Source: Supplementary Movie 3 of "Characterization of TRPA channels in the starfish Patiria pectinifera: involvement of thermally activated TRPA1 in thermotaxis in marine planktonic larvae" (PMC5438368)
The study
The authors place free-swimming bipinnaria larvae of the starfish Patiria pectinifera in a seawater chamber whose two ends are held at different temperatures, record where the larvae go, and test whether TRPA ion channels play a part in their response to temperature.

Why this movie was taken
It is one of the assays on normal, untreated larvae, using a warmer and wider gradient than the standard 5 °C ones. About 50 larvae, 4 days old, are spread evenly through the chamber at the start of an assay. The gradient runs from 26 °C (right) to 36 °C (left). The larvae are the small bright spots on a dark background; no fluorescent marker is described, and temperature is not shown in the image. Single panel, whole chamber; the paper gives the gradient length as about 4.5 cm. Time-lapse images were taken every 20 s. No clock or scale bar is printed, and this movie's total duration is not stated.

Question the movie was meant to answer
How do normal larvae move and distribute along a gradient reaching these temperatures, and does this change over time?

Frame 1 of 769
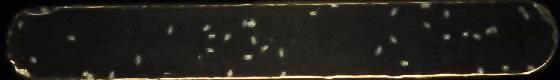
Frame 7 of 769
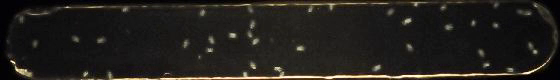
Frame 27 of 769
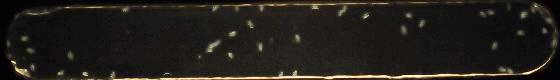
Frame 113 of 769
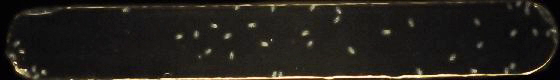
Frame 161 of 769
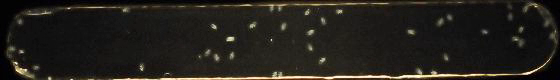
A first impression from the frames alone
Larvae slow in warm water but do not accumulate there, so the 30-31 °C edge may limit entry. Seen: larvae at 31-33.5 °C increasingly hold place, yet their number away from the walls falls from about nine to six, while 30-31 °C rises from one or two to about four. Known: undirected swimmers that slow in one zone should build up there. Inference: entry must be reduced. Larvae coming from cooler water may stall or turn at the 30-31 °C edge, or a weak avoidance may offset the slowing. The flat distribution would then hide a real response. Numbers are small and this is one run.

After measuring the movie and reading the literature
Few starfish larvae swim freely in near-lethal warmth
In the one film that reaches these temperatures, starfish larvae above about 31 °C mostly stayed in place without piling up and free swimmers were about four times rarer there than in cooler water, but the film cannot say whether larvae avoid the heat or are simply stopped and lost in it.

The test that would decide this, crossing rates at 29.5, 30.5 and 31.5 °C, cannot be run: fast larvae cannot be followed at one image per 20 s. The reader's numbers largely hold; its cause stays open.

The film holds 180 distinct images, one hour, one run. In open water at 31-33.5 °C (linear scale assumed) counts go from 9-8-8 to 5-6-5, and at 30-31 °C from 2-1-3 to 5-4-5. Three results soften this. Some warm-zone larvae move to the walls; with them the fall is about 10-11 to 9 by eye. Larvae began bunched there, and total density ends slightly above that of cooler water, 1.11. And images 39 and 40 are separated by a jump, probably a gap or disturbance.

'Holding place' concerns about five individuals, some fixed from the first image. Holding also happens in cool water and without a gradient, but takes up about 0.7-0.9 of warm-zone detections against 0-0.6 across the no-gradient chamber.

The firmest result is the scarcity of fast swimmers: their density at 31-33.5 °C is 0.26 of that at 27-30 °C (72 against 330 detections), against 0.81-3.10 in the five other movies, and it survives five detection settings. It was there before image 40 too (0.29). But a larva that slows also leaves the fast class, so this does not by itself show reduced entry.

Of four excursions followed by eye, two ran on to the hot end, two turned at about 33-34 °C and returned, and none stalled at 30-31 °C. They were selected for having entered, so turns at the edge would be missed. The hot end is an exit that the reader's argument leaves out.

Simulation does not settle it. A closed slowing-only model leaves too many larvae in open water. A model with loss at the hot end first seemed to need a cold-directed drift, but with two-sided criteria and a corrected start the gap nearly closed: 0.7-1.2% of runs fit without drift and 1.2-2.1% with it. 'Entry must be reduced by avoidance' therefore does not follow.

The paper reports pausing near 33 °C and death and says these larvae lack avoidance of extreme heat. It plots no counts for this gradient in Figs 1, 2, 6 or S1. What is left as new is the count itself: in this run there was no open-water build-up toward lethal heat. Upper limits to warmth-seeking are known in mosquitoes. Replicate 26-36 °C runs at video rate, with uniform 26 and 32 °C controls, would decide.

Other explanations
1. Weak, graded avoidance above about 31 °C (about 20%). For: held larvae do not increase although entrants should be captured; a closed slowing-only model leaves about 9-13 in the zone against 5-6 seen, though about 8-9 by eye with walls; 2 of 4 excursions turned back. Against: the other 2 of 4 ran on into lethal heat. The apparent preference for cold-directed drift in a check (up to 11% of runs without drift, 18-100% for drifts of 2-4 px per image) came from one-sided criteria and an over-counted held start (16 of 21). With two-sided criteria and a corrected start (11 of 21 held) it nearly vanished: mean pass 0.7-1.2% without drift against 1.2-2.1% with drift; best settings 6-9% against 9-24%. No model fits well.
2. An edge at 30-31 °C where larvae stall or turn, the reader's first option (about 10%). For: held larvae near x 305 and a small rise there. Against: the rise is mostly before image 40; holding also occurs at x of about 368, 457 and 517 and in the no-gradient movie; 0 of 4 followed entrants stalled there, with the selection noted.
3. Convection, buoyancy, depth or the disturbance at image 39/40 (about 10%). Not measurable here.
4. The authors' climb into lethal heat: 2 of 4 excursions agree; no open-water build-up toward heat is seen.

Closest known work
PMC5438368 (source, opened): nearest. Same movie; reports pausing near 33 °C, death and no avoidance. New here: counts, and the fast-swimmer deficit above about 31 °C in this one movie; not a proven behaviour.
PMC4718722 (opened in part): mosquitoes seek warmth but avoid targets above host temperature, through TRPA1. Same: upper cut-off to warmth-seeking. Differs: flying adult insect, genetic proof; avoidance is not shown here.
PMC5578741 (abstract only): E. coli thermophilic response that weakens with temperature.
PMC6208428 (abstract only): Chlamydomonas migrates to lower temperature; described as avoiding thermal stress.
PMC13286346 (abstract only): box jellyfish blocked at a halocline with no obvious avoidance; an analogous physical rival.
Six searches showed no other paper on echinoderm larvae in a heat gradient.

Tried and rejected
Repeats and order checked. The fixed bright dot at x 270 and the early speck at x 199 were removed. Temperature end points shifted: counts barely change. Fast-swimmer definition varied five ways and the RR movie added: result stable. Diffusion from pair displacements: unusable in the main movie. First simulation had a reflecting wall where larvae are seen to pass; second had one-sided criteria and too many held larvae at the start; both replaced by a check, which removed most of the support for avoidance. My first report gave avoidance 0.3 and 'partly supported'; both are lowered.

